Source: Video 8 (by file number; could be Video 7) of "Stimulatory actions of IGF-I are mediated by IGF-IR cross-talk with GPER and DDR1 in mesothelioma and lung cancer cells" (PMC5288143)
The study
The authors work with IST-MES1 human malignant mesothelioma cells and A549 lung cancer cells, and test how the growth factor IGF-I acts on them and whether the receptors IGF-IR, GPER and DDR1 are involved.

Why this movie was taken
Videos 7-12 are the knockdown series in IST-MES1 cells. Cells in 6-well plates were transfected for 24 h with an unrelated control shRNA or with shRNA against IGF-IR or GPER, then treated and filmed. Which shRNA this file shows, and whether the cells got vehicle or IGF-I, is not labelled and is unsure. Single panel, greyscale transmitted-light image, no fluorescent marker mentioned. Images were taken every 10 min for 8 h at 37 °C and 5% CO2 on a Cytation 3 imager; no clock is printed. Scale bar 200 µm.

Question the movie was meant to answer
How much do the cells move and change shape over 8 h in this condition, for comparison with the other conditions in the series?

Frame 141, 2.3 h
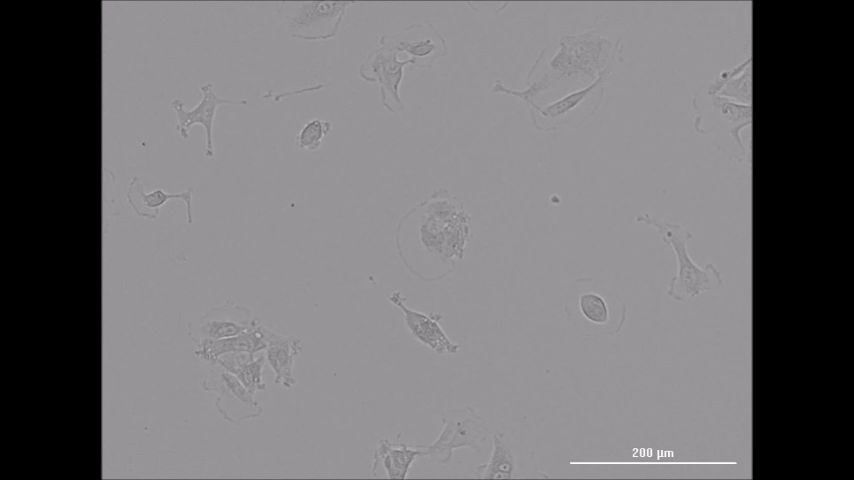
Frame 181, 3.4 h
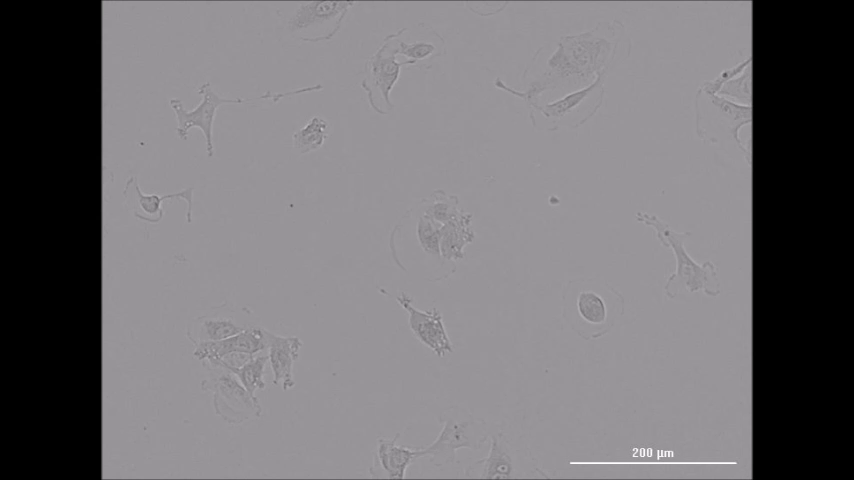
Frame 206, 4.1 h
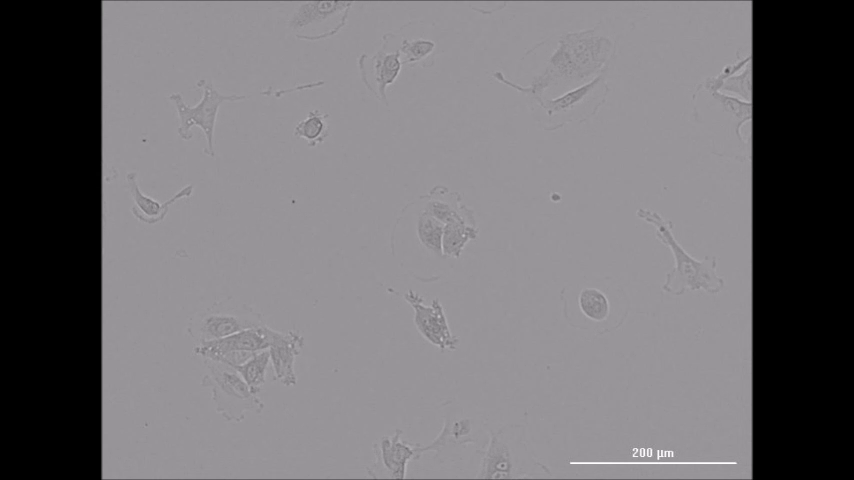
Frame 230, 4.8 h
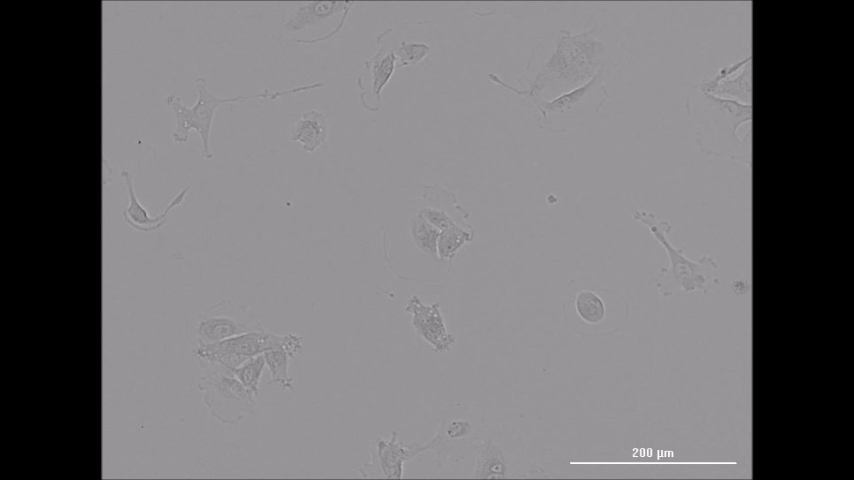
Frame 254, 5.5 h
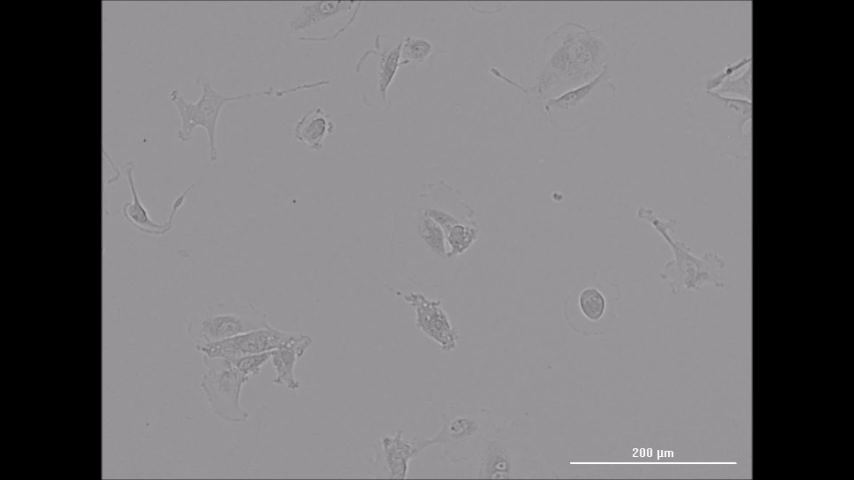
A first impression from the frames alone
The bead seems to slide along a thread that continues beyond it, slows down, then parks for about 3 h. Seen: against stationary debris the bead holds until about 1.9 h. It then moves roughly 20 µm by 2.3 h, 20 µm more by 3.4 h, and 8-9 µm in each of the next two 0.7 h steps. From about 4.8 h to 8.0 h it stays within a few micrometres. Its path curves, and it parks on ground lying cellward of where the tail tip was at 0.0 h. From about 4.6 h a very faint line also extends past the bead, away from the cell. Inference: that line does not fit my earlier reading that the bead is the fibre's end, whose adhesion simply let go. Either the bead slides as a swelling along a fibre still anchored further out, or it leaves a membrane trail. The slowing resembles release of stored tension, and the sudden lasting stop suggests a new anchor. The spiky end later re-extends to about 10-15 µm short of the bead and also stops, so the parked bead may mark an adhesive site. Retraction fibres and migrasomes are known, but a mobile-then-parked bead with a thread on its far side is not explained by the background. The line is near the detection limit.

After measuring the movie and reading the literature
A towed bead halts, leaving a thread behind
In one event, a small bead on a fine fibre behind a cancer cell jumped about 27 µm towards the cell, crept on more slowly as the cell's tail drew back, and then stopped for the last three hours, with a faint stationary line beyond it on or beside ground the tail had covered.

A migrating cell often leaves fine retraction fibres behind its tail, some with beads. The first reader saw one such bead move, slow and park, with a thread beyond it. After registering 48 distinct images on fixed debris, I confirm this for that one bead. The mechanism is untested: no label or cut is available, and I found no second run-and-park in four other movies sampled.

The bead barely creeps until 1.83 h, covers 27 µm in half an hour, continues at about 11 µm/h until 4.5 h, and from 5.0 h stays put with 0.57 µm scatter. One exponential does not fit, so this is not a single relaxation. During the jump the gap to the cell falls from 38 to 25 µm, as if an outer hold had failed and the fibre shortened. Afterwards the gap stays at 17-24 µm, and steps of bead and tail tip correlate at 0.56 (p about 0.03, 12 steps). That supports being drawn along behind the tail. It is not a rigid tow: the bead advances 21 µm and the tip 15 µm, and its steps are turned 7-18 degrees from the tip on a bowed course, which suggests a guide. The cell-side thread is not detectable from 4.33 h; the bead moves a few µm more and stops. Loss of the pull is enough to explain the stop; a new anchor is possible but not required.

The far-side line is real. From 3 h it stands out against parallel offset paths (3.15 grey levels against at most 0.49 at its clearest), appears in freshly coded frames, and has no counterpart around debris. Its streaks do not move with the bead. They start at about 24 µm, where the path enters the tail's 0 h outline; further on, the path runs inside or within about 4 µm of it. None is seen at 8-18 µm, although a very thin tube there could be missed. The simplest reading is residue of fibre or membrane on or beside old tail ground; a swelling sliding along a stuck-down fibre remains a fair rival.

Parked beads themselves are ordinary: two lie still with one-sided threads in s001, and fibre remnants persist in s011. The title card shows vehicle with control shRNA, and s007 is the same movie, so nothing follows about IGF-I or knockdown.

The paper's text passages and Figures 9 and 10 do not treat this. Puncta moving on retraction fibres, and stationary migrasomes left after fibres break, are published. This is one well-resolved example of a known kind.

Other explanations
1. Swelling sliding along a fibre still anchored further out or stuck down: about 25%. For: the bowed guided course, a line on both sides of the bead at 3-4 h, the bead gaining on the tip in the slow phase, and published mobile puncta on retraction fibres (PMC9950420). Against: no line persists at 8-18 µm; but the fibre was itself faint there early on, so a thin tube could be missed. From about 24 µm onward it is hard to separate from the best reading.
2. New active anchor as the main cause of the stop: about 10%. For: 0.57 µm scatter for 2.5 h, and some adhesion must hold the bead. Against: loss of the cell-side pull is enough, and 2 beads in s001 lie still without a cell.
3. Free particle: about 3%. Against: a thread joins it to the tail and it moves only cellward along it.
4. Drift, ringing or codec ghost: about 2% for the bead and 5% for the line. Against: debris registration, offset-path nulls, debris ring control, refreshed frames.

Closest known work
PMC9950420 (opened by passage) is the nearest: small puncta move along retraction fibres in live cells and coalesce into swellings; swellings move along model membrane tubes. Same: a mobile bead on a retraction fibre. Left as new here: only the sequence of a run of about 60 µm, arrest, and a stationary far-side line, in one unlabelled mesothelioma cell.

PMC5674152 (opened by passage): migrasomes carry integrin beneath, are largely stationary and tether fibres, which eventually break and leave them. Same: a stationary bead after fibre loss. Different: here the bead moves first.

PMC11900186 (abstract only): tension-driven bulging of retraction fibres. PMC11473597 and PMC7617726 (openings only): migrasome reviews. One search found no mesothelioma report.

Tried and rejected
Single-exponential release of tension (systematic residuals). Fixed-length tow (the bead gains 6 µm on the tip over 2.5-4.5 h). Stage drift (large raw jitter, removed). Ringing (debris control). Condition effect (one event; s007 is a duplicate). Automatic tail-tip positions jump between 22 and 58 µm before 1.5 h and are used only from 1.5 h. The 0 h outline comes from a single image mask that also includes the bright halo, so its edge is uncertain by a few µm. The cell-side contrast after 5.1 h is contaminated by the cell's halo and not used.

